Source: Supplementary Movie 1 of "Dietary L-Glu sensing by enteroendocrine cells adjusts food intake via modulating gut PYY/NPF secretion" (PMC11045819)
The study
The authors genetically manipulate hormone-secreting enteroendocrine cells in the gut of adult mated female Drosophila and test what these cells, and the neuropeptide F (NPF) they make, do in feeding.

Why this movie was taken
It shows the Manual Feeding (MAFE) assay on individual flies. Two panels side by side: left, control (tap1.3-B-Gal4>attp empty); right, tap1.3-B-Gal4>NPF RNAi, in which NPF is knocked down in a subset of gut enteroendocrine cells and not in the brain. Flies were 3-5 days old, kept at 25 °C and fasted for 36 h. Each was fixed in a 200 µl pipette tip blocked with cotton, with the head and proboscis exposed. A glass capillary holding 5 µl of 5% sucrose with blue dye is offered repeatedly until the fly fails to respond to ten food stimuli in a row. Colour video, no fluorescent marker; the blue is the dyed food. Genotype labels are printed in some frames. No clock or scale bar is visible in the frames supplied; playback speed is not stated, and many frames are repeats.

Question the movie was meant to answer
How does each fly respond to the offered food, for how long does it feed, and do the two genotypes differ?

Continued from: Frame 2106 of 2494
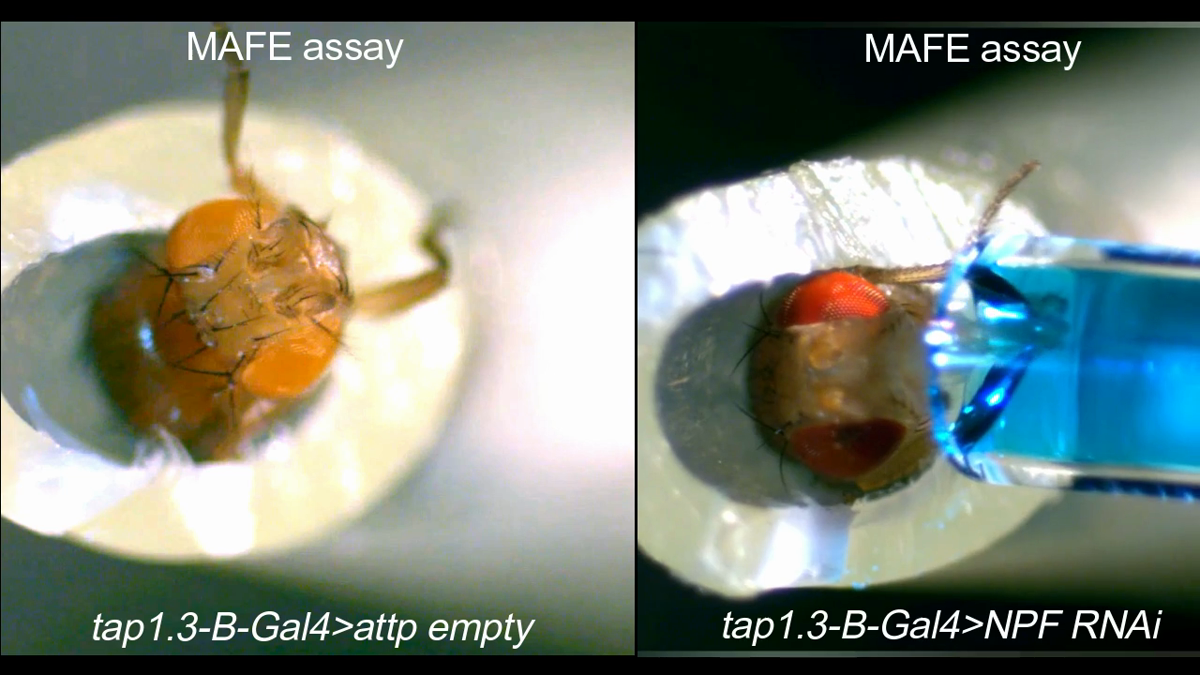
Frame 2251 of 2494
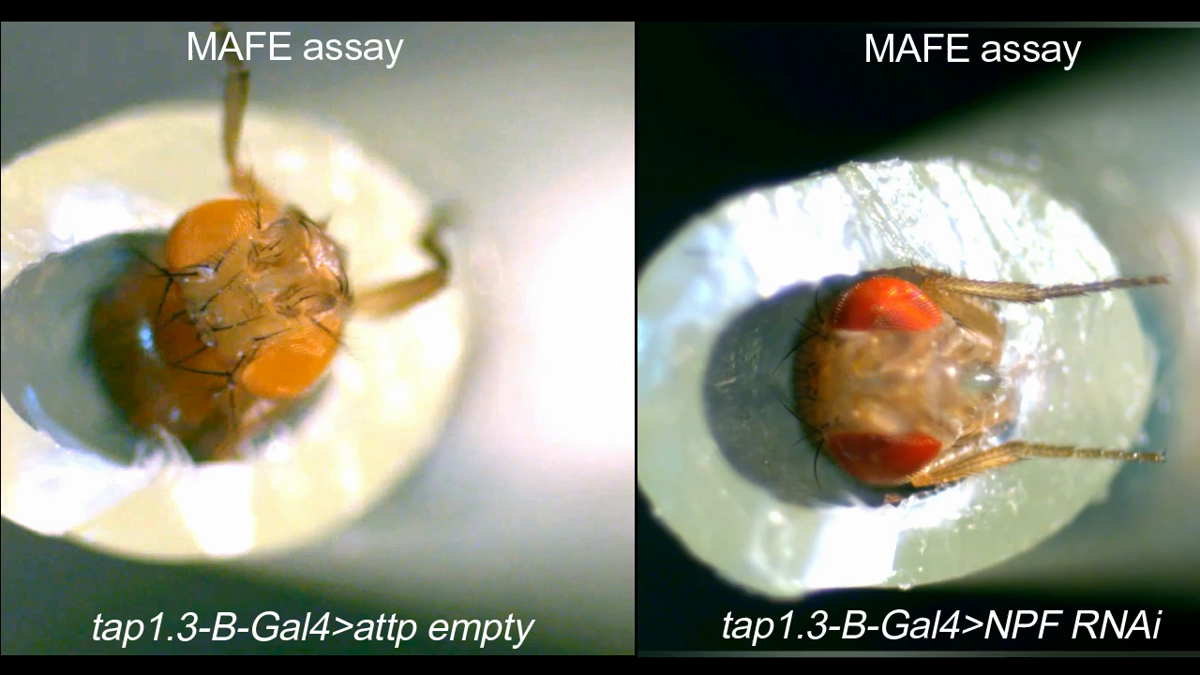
The knockdown fly ends its restarted bout, again letting go of the food before the food leaves. Its mouthparts still bend the food surface inward early in the interval. The surface then flattens and the dark labellar lobe disappears while the glass is still against the face, as when its first two long bouts ended. This bout is by far its shortest, lasting only about 55 frames. Once the capillary is gone, the proboscis is mostly folded, with a small glossy trace of liquid at its tip that does not visibly grow into another drop.

Withdrawal with sugar within reach suggests falling drive to the proboscis extensors, probably from accumulating satiety feedback or taste adaptation, though a slight shift of the glass could have broken contact. Bouts that shorten in succession are what growing fullness would produce, even with gut NPF reduced. One foreleg, flexed beside the eye at first, extends to join the other; both then stay forward with little movement, so leg posture is maintained.

Both earlier stops proved to be pauses, so only refusal of a new offer would indicate satiety. The control remains a held frame.

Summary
In flies generally, sugar on the tarsi and labellum drives proboscis extension and pumping, while crop, gut and hormonal signals oppose them as the meal proceeds; gut NPF is one such sugar-satiety signal (PMC9684077). Both fasted flies responded at frame 1 and had the labellum in the food by about frame 11, when the genotypes looked alike. The control drew its labellum out near frame 880, with the capillary still at its face. Its legs and neck stayed active. Offered food again from about frame 1281, it did not extend for about 150 frames, then fed from about frame 1436 to 1581 and withdrew again. Its panel is a held image from about frame 1640.

The knockdown fly stayed on the food until about frame 1321, apart from a momentary loss near frame 261 when the capillary moved away. It extended its proboscis into empty space near frame 1446, then fed again from about frame 1581 to 1756 and from about frame 2086 to 2141. Each of these three bouts ended with the labellum leaving the liquid before the glass left. In both flies, then, stops followed by a new offer proved to be pauses.

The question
The movie answers this partly. Both flies accept sucrose readily, and both resume after a first long bout; 36-h-starved flies usually take several bouts in this assay (PMC4687088). The difference is one of degree. The knockdown's first bout lasts about 440 frames longer. It extends about 30 frames after each later offer reaches its face, against about 150 for the control. It spends about 1,540 frames on the food in three bouts, against about 1,010 in two. This fits prolonged feeding with gut NPF knocked down. However, there is one fly per genotype, playback speed and recording alignment are unknown, capillary handling differed, and the control recording stops earlier. After about frame 2161 no further offer is made to the knockdown, and I did not see ten consecutive refusals by either fly. Swallowed volume cannot be measured, and NPF itself is not shown.

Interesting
1. The knockdown brought dyed drops out of its mouth twice with no capillary near: one grew between frames 1956 and 1976 and was gone by 2026, and a larger one grew from about frame 2406 to the end. The liquid must have come from the fly, probably from a full crop, as in bubbling by blowflies (PMC5908842). I am confident of the origin in the fly, but not of the crop as source or of any link to NPF, since no control fly was filmed for long after a full meal. Imaging dye in the crop of both genotypes after matched meals would test this.

2. The knockdown fully extended its proboscis without food near frame 1446, and again near frame 2026 as its first drop disappeared. Residual sugar, lasting feeding excitability or drop handling could explain these. The extensions are clear, but their cause and any link to NPF are uncertain. Rinsing the mouthparts and tarsi, then counting extensions in many flies of each genotype, would separate these.

3. The knockdown's eyes look more darkly pigmented (frames 1011, 2251). The transgenes may carry different doses of an eye-colour marker, and mutations in *white* have been linked to metabolism and behaviour (PMC12239204). I am moderately confident of the pigment difference, though lighting contributes, and unsure that it matters. Background-matched controls, including RNAi without Gal4, and NPF rescue would test this.

